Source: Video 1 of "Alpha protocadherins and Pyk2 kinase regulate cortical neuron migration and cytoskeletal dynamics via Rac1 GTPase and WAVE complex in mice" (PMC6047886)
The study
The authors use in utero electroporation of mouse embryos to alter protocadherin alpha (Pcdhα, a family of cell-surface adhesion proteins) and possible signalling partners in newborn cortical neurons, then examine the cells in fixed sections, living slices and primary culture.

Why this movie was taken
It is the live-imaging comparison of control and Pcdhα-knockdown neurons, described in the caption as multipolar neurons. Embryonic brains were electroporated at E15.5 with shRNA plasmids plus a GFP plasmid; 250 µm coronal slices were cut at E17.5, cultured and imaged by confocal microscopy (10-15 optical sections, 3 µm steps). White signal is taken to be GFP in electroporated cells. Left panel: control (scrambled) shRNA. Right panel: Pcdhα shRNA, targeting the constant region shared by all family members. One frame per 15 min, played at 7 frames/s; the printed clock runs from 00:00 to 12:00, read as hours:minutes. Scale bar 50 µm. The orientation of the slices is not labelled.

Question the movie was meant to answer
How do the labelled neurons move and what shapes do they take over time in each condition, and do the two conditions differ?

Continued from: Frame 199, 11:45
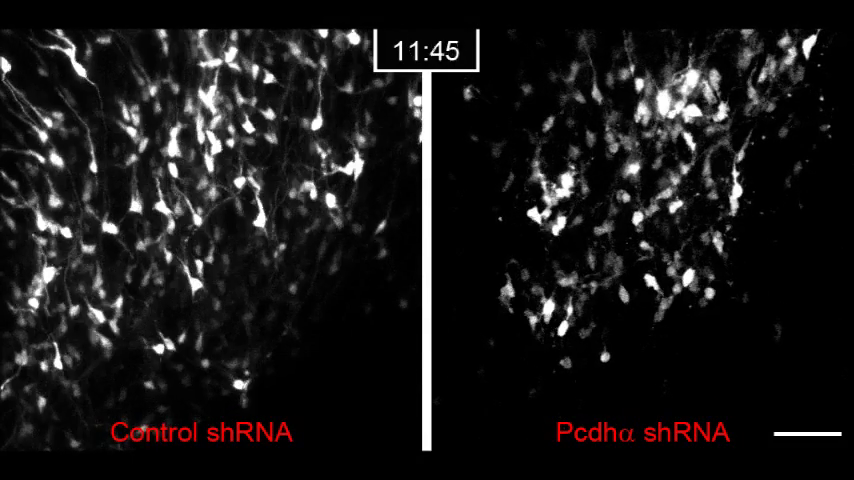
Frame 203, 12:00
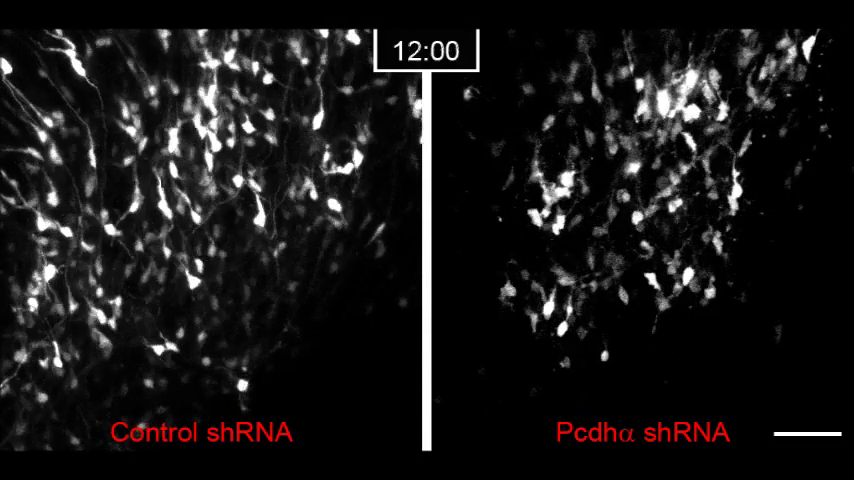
The control neurons are narrowing into the shape that precedes or accompanies a nuclear step, several at once. In the left-centre, two teardrop or triangular somata become slender spindles tapering into thick ascending processes, and a third soma above them elongates along its leading process. Their centres rise by only about 5 µm or less, so these are probably early or small steps, with cytoskeletal forces drawing the soma into the process. Below, a rounded cell becomes teardrop-shaped and rises about 5 µm. The cell with the forked leading process nearby hardly moves, so it has not yet converted its branching into a climb.

The Pcdhα-depleted neurons change little: most somata stay within a few micrometres, including the beaded right-hand cell. Over 12 hours, repeated steps were common in control neurons and rare after depletion, although remodelling continued. This fits impaired migration and less stable polarity, but the two slice regions may not match.

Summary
Newborn cortical neurons migrate by settling on a dominant leading process, then drawing the soma into it in steps. Control neurons did this repeatedly. Somata climbed 20-30 µm behind ascending processes (04:45-06:00) and 35-40 µm by 07:30, with rests, branching and reorientation between steps. One slid back about 15 µm (03:15-04:00), rested, then jumped 22 µm in 15 minutes (05:15). The large branched cell sampled its surroundings for hours, then jumped sideways at 06:30-06:45. By 12:00 the deeper right part of the control slice had largely emptied of bright cells, consistent with onward migration; its edge receded well before the abrupt dimming after 09:30.

Pcdhα-depleted neurons stayed more crowded and irregular, yet kept making neurites, and some became bipolar. Several deeper somata ended roughly 40-65 µm higher over 12 hours. However, an isolated speck outside the cluster rose about 37 µm over the same time, and the whole labelled field moved at a similar pace, so most of this looks like tissue shift; fixed features in the upper control slice rose only about 5-15 µm. One depleted cell did step, by about 8 µm at 05:15 and 17 µm by 08:15. Polarity and protrusion therefore persist, while efficient locomotion is rare. Whether adhesion, actin control or soma-process coupling limits it is not shown.

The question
The movie answers the question partly. Control neurons include many aligned bipolar cells and some multipolar ones (00:00, 03:15), and move by fast steps separated by pauses (05:30, 06:45, 09:15). Depleted neurons are more often rounded or irregular, show fewer long aligned processes, and mostly move little beyond the shared shift (05:15 and 08:15 are the clear exceptions). About a quarter of the one-hour stretches followed carried control somata up by more than 10 µm, against about a tenth after depletion, although crowding makes these counts approximate. This supports slower migration and less stable polarity, but not a complete block. One region per condition, possibly unmatched depth, unmeasured knockdown, display changes, cell overlap and the lack of rescue prevent firm attribution to Pcdhα.

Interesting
1. One depleted neuron twice forms a swelling ahead of its soma, waits, then moves the soma into it (03:00-05:15, 06:30-08:00). In other cortical neurons, loss of dynein or Lis1 slows migration while leaving the dilation largely intact (PMC5532600). Depletion may likewise delay entry of the soma rather than process preparation. Confidence is fairly high for the sequence, low for its generality. Nuclear and centrosome labels in many cells of both conditions would test it.

2. A control multipolar neuron jumps about 18 µm sideways along a new process (06:30-06:45). Nuclear stepping may therefore not require a radial leading process. Confidence is fairly high for the movement, low for the mechanism. Nuclear and centrosome labels, with acute dynein or myosin II inhibition, could test it.

3. One depleted neuron goes from spindle to star-shaped and back (07:30-09:15) with little accompanying advance. Polarity may form but fail to stabilise or engage the soma. Confidence is moderate, since thin neurites can leave focus. Imaging centrosome position and actin at higher resolution, with shRNA-resistant Pcdhα rescue, would show whether this is a specific effect.

